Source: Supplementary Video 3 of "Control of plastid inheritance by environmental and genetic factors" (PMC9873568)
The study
The authors use tobacco (Nicotiana tabacum) to ask what determines whether plastids from the pollen parent reach the offspring. They examine pollen at successive stages, from plants grown under standard conditions or under stress.

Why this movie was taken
It belongs to the imaging of early pollen tubes. Mature pollen came from plants kept at 10 °C while the pollen developed; their nuclei are wild type and their plastids express the red fluorescent protein DsRed. The pollen was germinated in vitro with the DNA dye SYTO11 for 2–3 h at room temperature, then filmed live by confocal microscopy. Magenta: plastids (DsRed). Green: the generative cell nucleus (SYTO11). Grey appears to be transmitted light, showing the tube. A white arrowhead marks plastids the authors want followed; the caption also mentions an asterisk for other plastids. Single panel, 19 frames. A clock with seconds is printed bottom left, but the first frame reads 15:12:24 and the last 15:12:17, so the playback order is unclear; the frame interval is not stated. Scale bar 5 µm.

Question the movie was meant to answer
Where are plastids in the pollen tube relative to the generative cell, and how do they move compared with its nucleus?

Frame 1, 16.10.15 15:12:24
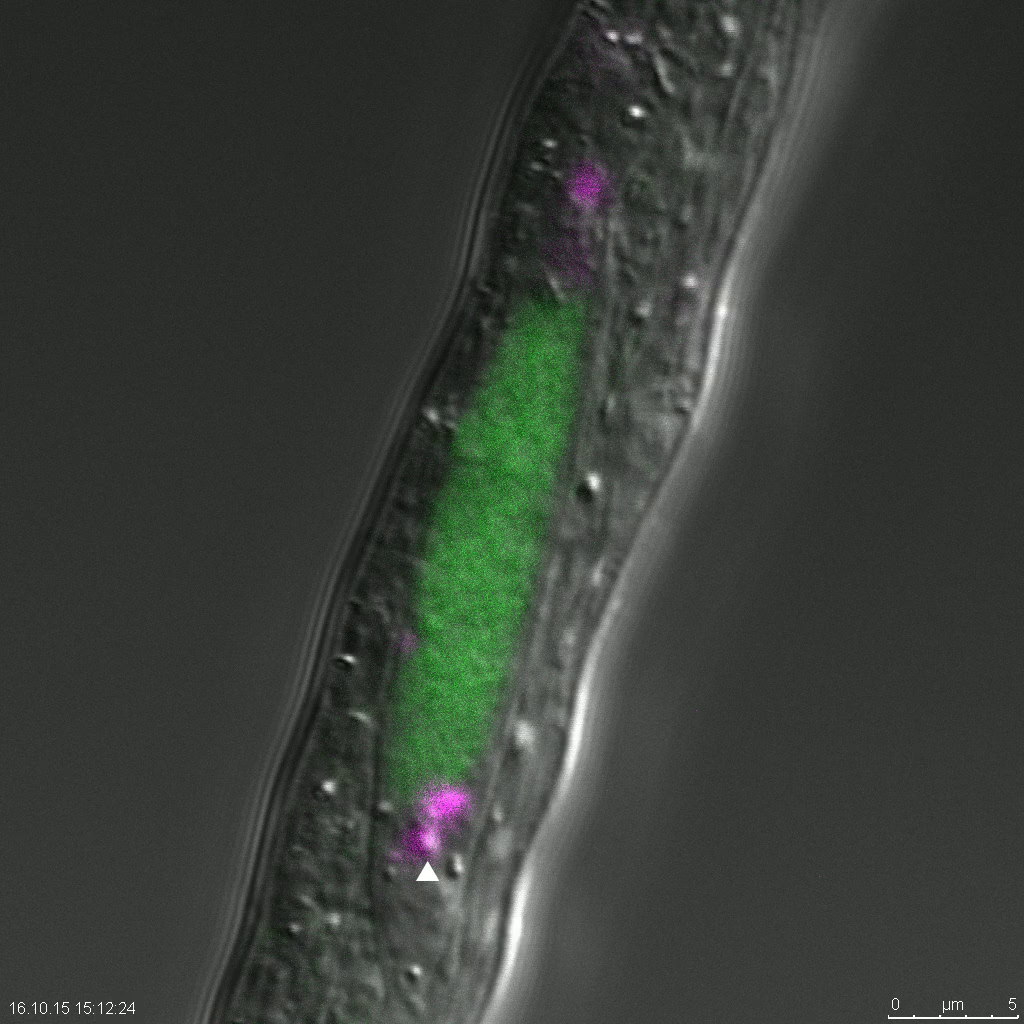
A tobacco pollen tube is a cell carrying another cell: the large vegetative cell builds the tube, and the spindle-shaped generative cell travels inside its cytoplasm, later dividing to form the two sperm. In tobacco, plastids are normally kept almost entirely out of the generative cell by the asymmetric first pollen mitosis, so offspring inherit maternal plastids. This pollen developed at 10 °C, and the movie probes whether any DsRed-labelled plastids belong to the generative cell. Vegetative plastids should be carried independently by actin-based streaming, whereas plastids enclosed with the nucleus should keep company with it.

Here the generative cell has not yet divided: SYTO11 marks one smooth, elongated nucleus, roughly 20 µm long, aligned with the tube and without visible condensed chromosomes. The arrowed plastids form a tight cluster against one nuclear pole. Faint longitudinal lines in transmitted light flank the nucleus and continue past this cluster; they may be the generative cell's boundary, which would place these plastids in its polar cytoplasm. Other plastids lie beyond the opposite pole, and a faint one sits at the nuclear flank; their compartment is unclear. Proximity in one optical section cannot separate enclosure from chance contact, so shared movement is the next test.

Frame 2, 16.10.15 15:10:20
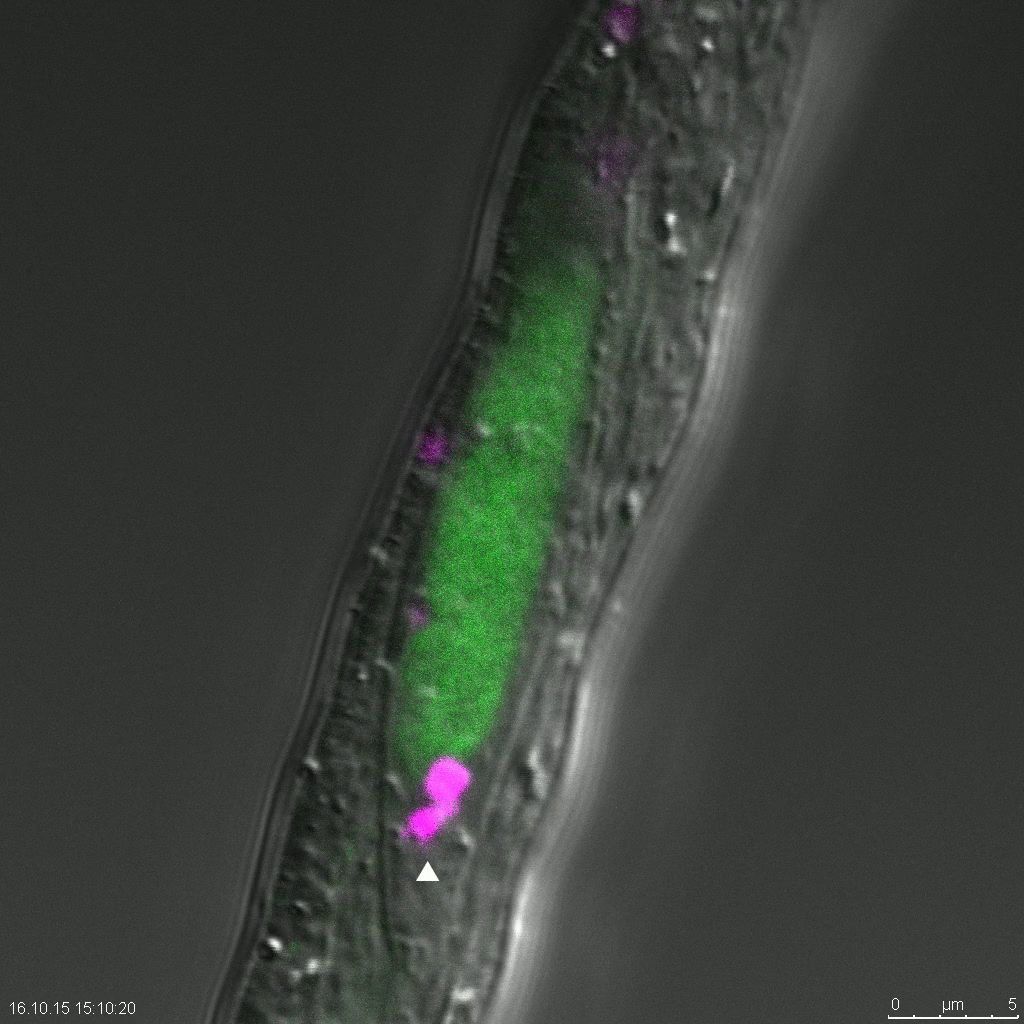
The generative nucleus and the arrowed plastids behave as one unit while the vegetative cytoplasm around them rearranges. By the clock this frame is about two minutes before the one already described, so forward in time the nucleus shifts roughly 1 µm along the stationary tube, toward its arrowed pole. The plastid cluster shifts nearly as far and stays against that pole, though its two lobes look dimmer and more diffuse at the later time. The faint plastid at the nuclear flank also keeps its position relative to the nucleus, making it a second candidate for the generative cell. A diffuse plastid just beyond the opposite pole also lies about 1 µm farther along later, so it may be a third.

Another plastid, nearer the tube wall, is here but absent two minutes later, and the vegetative granules no longer match, as expected if actin-myosin streaming carries them. In other Nicotiana cells, organelles move on average at 0.6–1.5 µm/s (PMC4591342), so a free cluster would probably have been swept away. This favours enclosure in the generative cell, though tethering to its outer surface, or a chance return between these two frames, is not excluded. The cluster's later dimming probably reflects bleaching or focus, not plastid loss.

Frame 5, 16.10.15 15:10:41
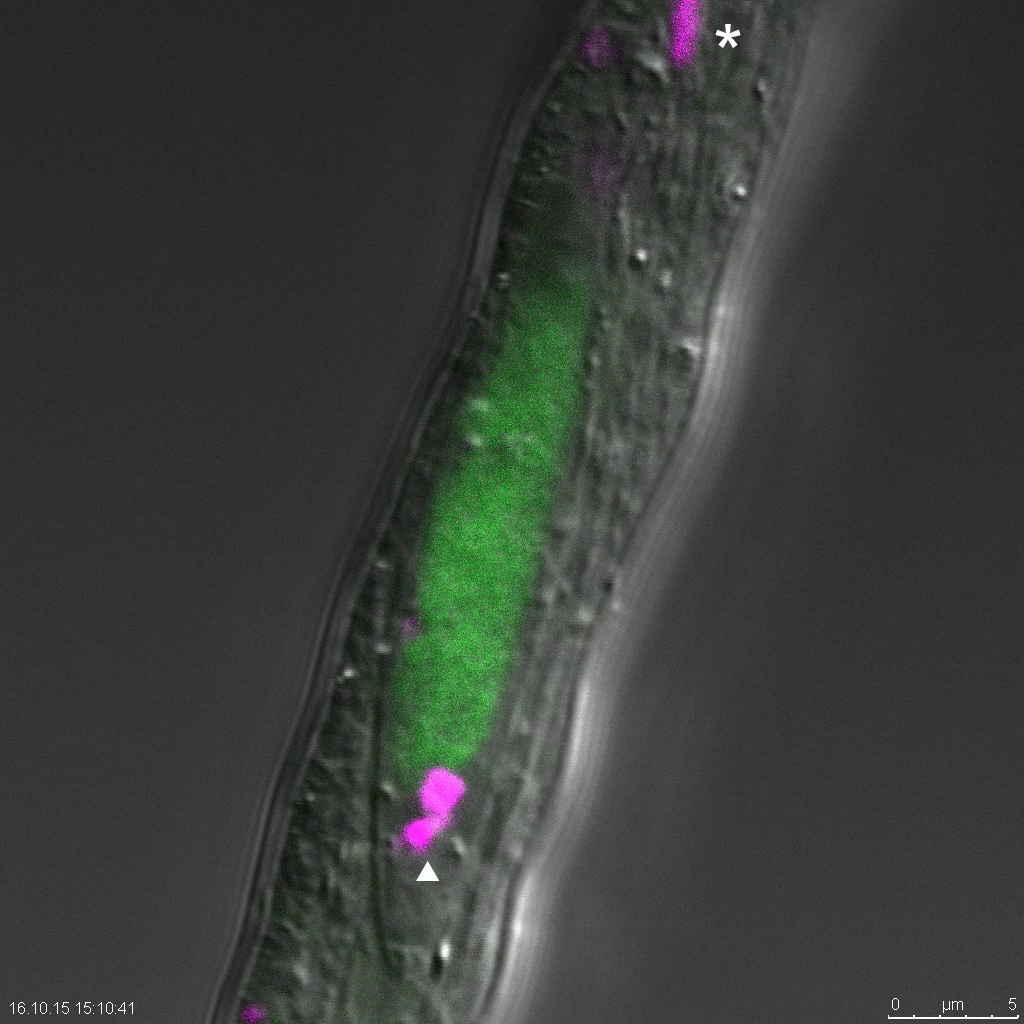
The vegetative cytoplasm keeps streaming past the generative cell while the arrowed plastids stay with its nucleus. Over 21 s the nucleus, the cluster at its pole and the faint flank plastid all creep about 0.5 µm in the same direction, in small steps with their spacing preserved. A chance return therefore looks unlikely, at least in this interval.

The plastid near the tube wall leaves the plane within about 7 s, and an elongated plastid, now asterisked, enters beyond the opposite nuclear pole. Its leading end advances roughly 2 µm in about 7 s, some ten times faster than the cluster, and it lies along the tube axis as if carried on a longitudinal actin cable. It is probably vegetative, though its 0.3 µm/s is slower than the streaming speed I quoted earlier.

Two dimmer plastids beyond the opposite pole also drift slowly, the nearer one by roughly as much as the nucleus, so slow movement alone does not prove enclosure; tethering remains possible.

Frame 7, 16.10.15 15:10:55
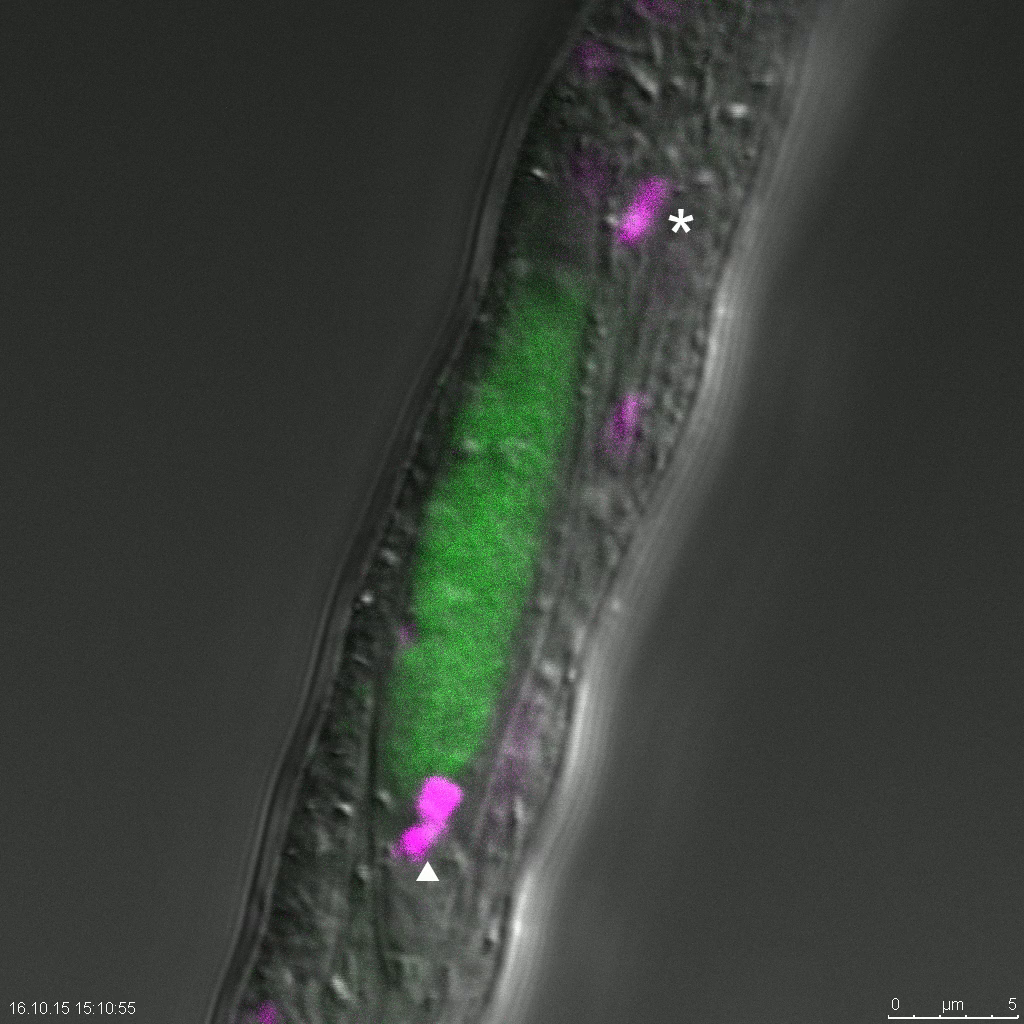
The vegetative cytoplasm now carries plastids past the generative cell, while the arrowed cluster stays at the nuclear pole. The asterisked plastid covers about 7 µm in 14 s, roughly 0.5 µm/s, fast enough to support transport along actin by myosin. It heads toward the arrowed pole and reaches the cytoplasm just beside the opposite one. Another plastid comes into focus alongside the nucleus, and a blurred one near the arrowed pole, both in the lane toward the tube wall.

The nucleus, cluster and flank plastid together creep only about 0.3–0.4 µm the same way, some twenty times slower. The cluster lies between the faint longitudinal lines, whereas the passing plastids run outside or across one of them, which strengthens my guess that these lines mark the generative cell's boundary. Enclosure is therefore more likely, but firm attachment to that cell's surface could also shield plastids from the stream. The diffuse plastid beyond the opposite pole is passed by the asterisked one without being swept along and creeps only about 0.2 µm along the tube, so it still fits the nucleus's slow drift rather than the stream.

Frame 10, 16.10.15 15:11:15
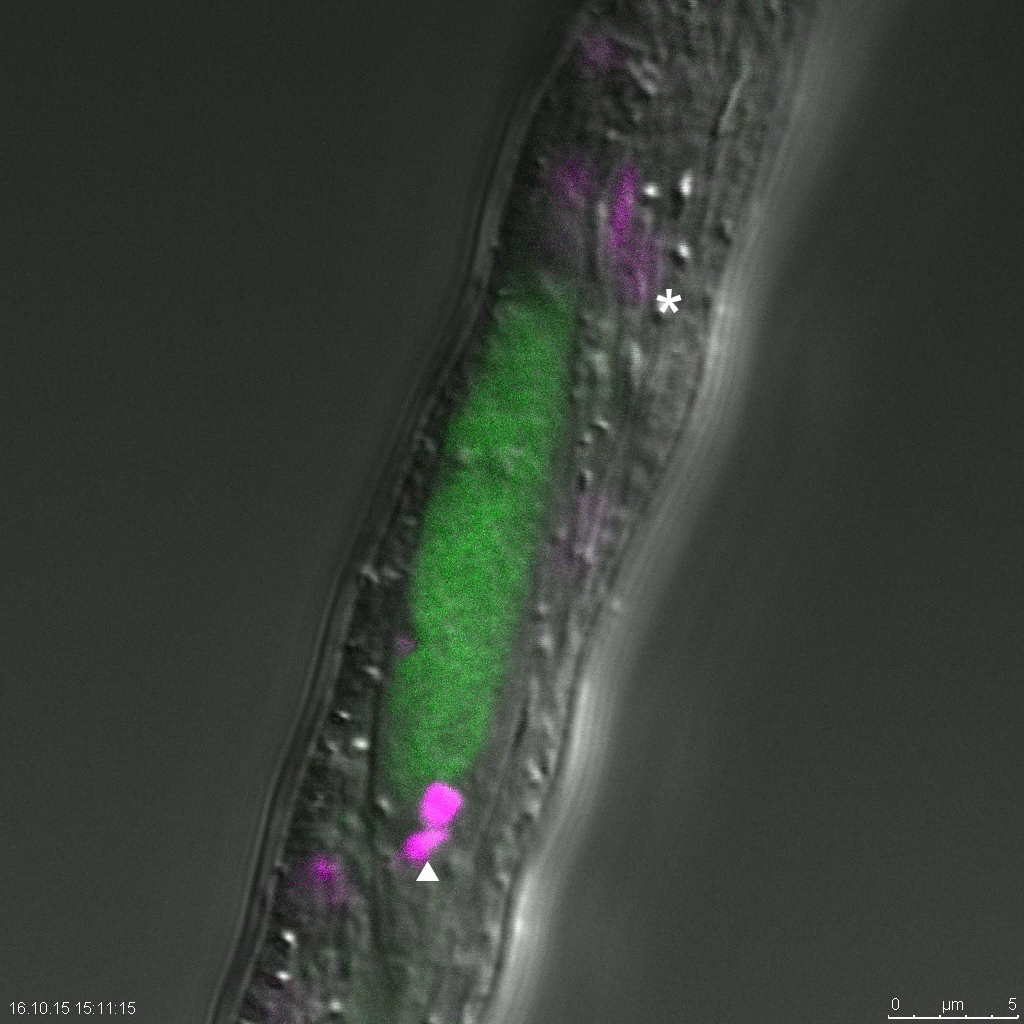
The vegetative cell moves plastids both ways along the tube, while the generative cell's nucleus and arrowed cluster follow neither stream. On the side opposite the asterisked plastid, what is probably one plastid heads the other way, covering about 4.5 µm in 7 s (0.65 µm/s) before stalling near the far tip of the arrowed cluster, outside the faint boundary line. Opposed movement on the two sides of the generative cell is hard to explain by drift of the whole contents and suits myosin-driven transport on actin cables of opposite polarity.

Transport is also stop-and-go. The asterisked plastid slows to about 0.1 µm/s and blurs as it leaves focus, while a second plastid comes up behind it at roughly 0.6 µm/s in the same lane. It has probably loosened its hold on its track or met an obstacle. Vegetative plastids can therefore be slow too, so a brief pause proves little; the cluster's persistent pairing matters more. Nucleus, flank plastid and the diffuse plastid beyond the opposite pole creep about 0.3 µm, and the cluster 0.1–0.2 µm, in the same direction. This favours enclosure without excluding tethering.

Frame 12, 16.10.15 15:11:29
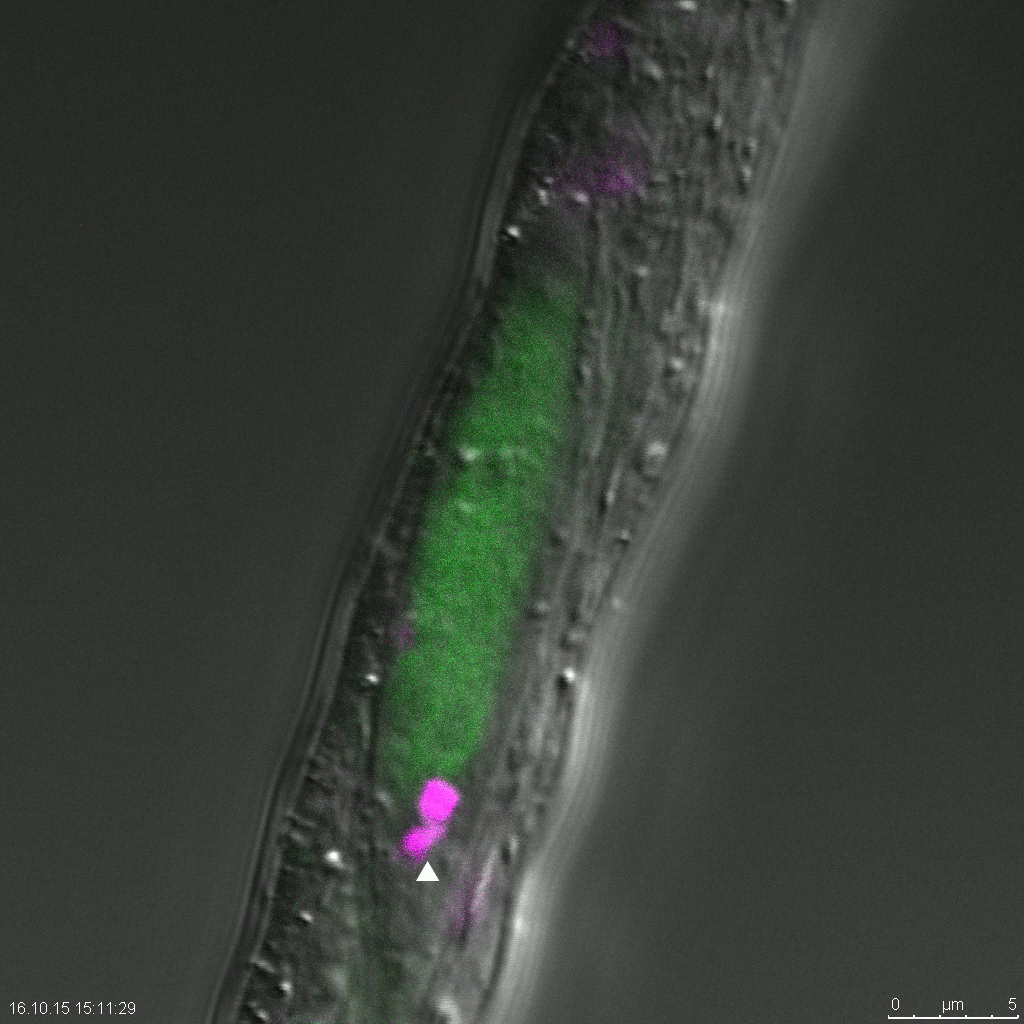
The vegetative cell continues two-way transport, and within 14 s most plastids alongside the generative cell have been replaced, while the arrowed cluster keeps its place at the nuclear pole. The plastid that had stalled near the cluster's tip has probably restarted: a matching one appears about 6 µm farther in its original direction 7 s later (roughly 0.8 µm/s), then leaves the plane. A pause followed by renewed transport suits myosin regaining its hold on an actin cable.

In the opposite lane, the asterisked plastid and its follower can no longer be told apart. One bright plastid beside the opposite pole is gone by the end, but a blurred one remains a little farther from that pole, now overlapping the slow diffuse plastid there; it may be either of the pair, parked. An elongated plastid now lies outside the faint boundary line near the cluster, but its origin cannot be traced.

Nucleus, cluster and flank plastid stop creeping and perhaps slip back 0.1–0.2 µm, close to the measurement limit. Their nearly unchanged spacing while traffic turns over on both sides strengthens the case for enclosure, though a firm external tether would look the same.

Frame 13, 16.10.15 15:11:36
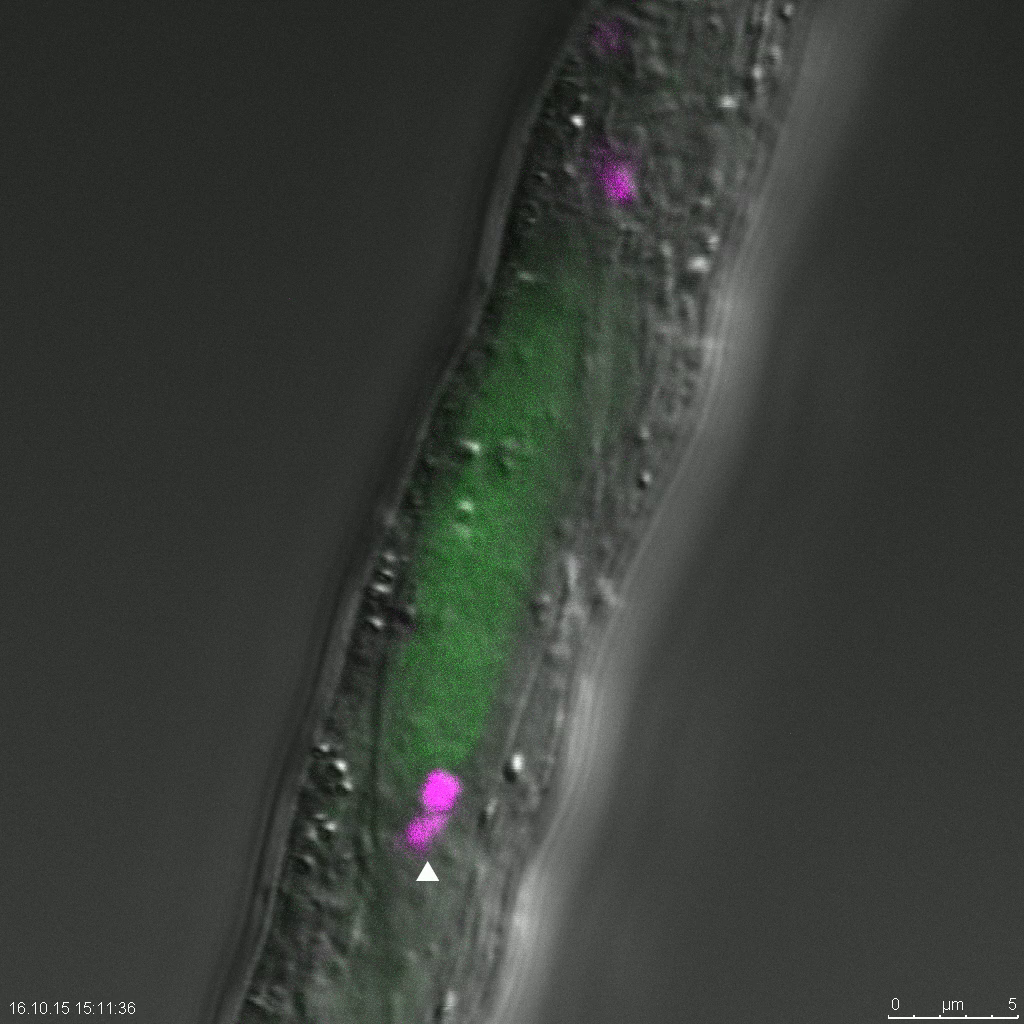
The generative cell's nucleus and the arrowed plastids now back up together, away from the arrowed pole. Both retreat about 0.4 µm in 7 s, which makes the earlier tentative slip more credible. The cluster keeps its two-lobed shape and its contact with the nuclear pole through a change of direction, which is harder to explain by independent transport than a shared one-way creep. Enclosure gains support, though a firm tether would reverse too. Probably the streaming vegetative cytoplasm is nudging the whole generative cell back and forth; in Arabidopsis, movements of the vegetative nucleus follow the surrounding actomyosin-driven streaming, while microtubules and kinesins limit the drift (PMC11211427).

The optical plane also shifts: SYTO11 dims along the whole nucleus and the tube wall looks different, so the wall is a poor ruler here, and a small apparent shift from focus cannot be excluded. The flank plastid has almost faded near its old position, probably because it too is out of focus. The plastid beyond the opposite pole sharpens for the same reason, but it overlaps the slow diffuse one and cannot serve as a fixed reference. Around the generative cell, vegetative granules are again rearranged, and the elongated plastid outside the boundary line has left the plane.

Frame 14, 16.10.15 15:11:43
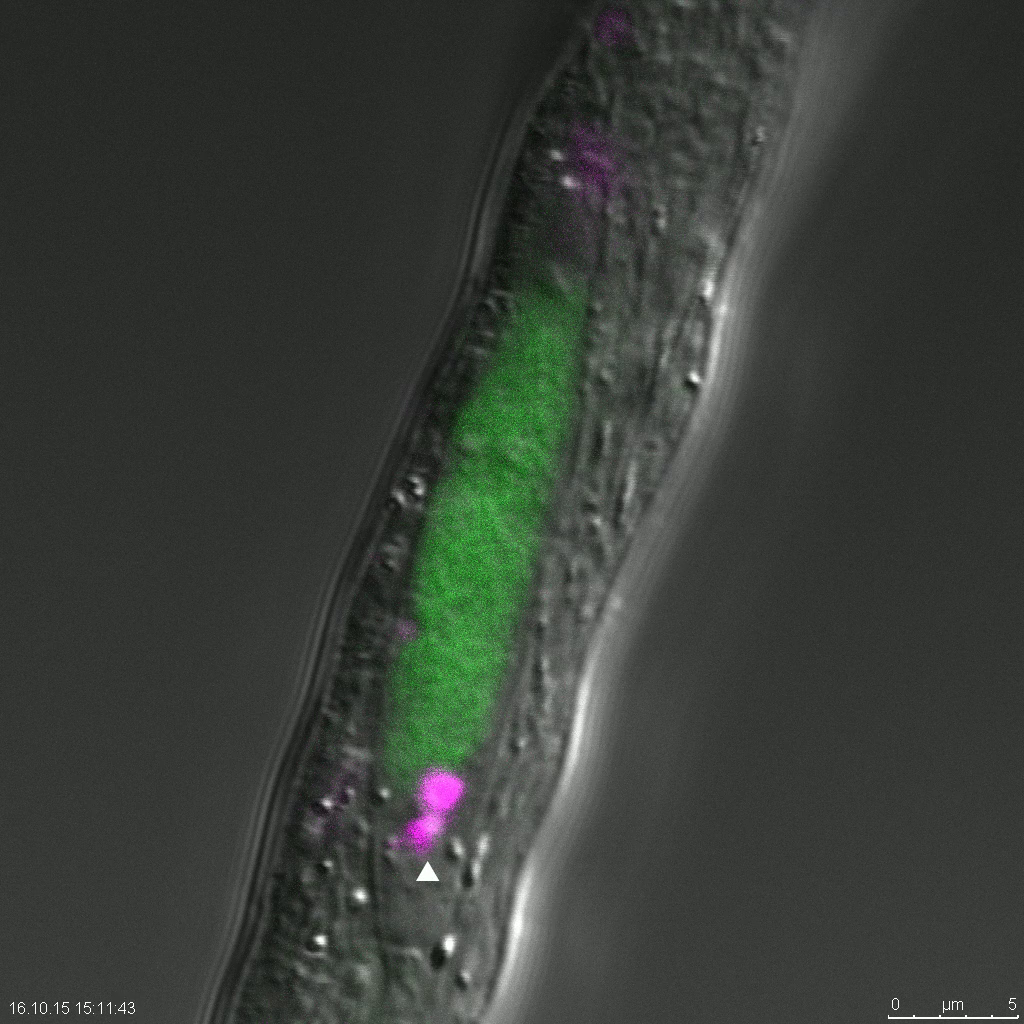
The generative cell's nucleus and the arrowed plastids hold their position together, while the vegetative cytoplasm is again rearranged around them. The cluster stays within about 0.1 µm of its previous place, still touching the nuclear pole, and the nucleus stays within about 0.1–0.2 µm. The retreat has therefore paused without separating the pair. It also survives the return to a sharp view of the nucleus, so it was real movement and not a product of focus.

SYTO11 is brighter and the nucleus sharper, but granules overlying it have gone and the tube wall also looks different. A change in optical plane is more likely than a change in DNA. The small DsRed lobe at the cluster's far end, faint before, now stands out for the same reason.

The flank plastid returns in a shallow notch in the nuclear outline, a second candidate for the generative cell's thin cytoplasm, though an external plastid pressed close could look similar. A diffuse plastid newly appears near the tube wall beside the arrowed pole, probably vegetative. The plastids beyond the opposite pole blur into one cloud, so their apparent movement is unreliable.

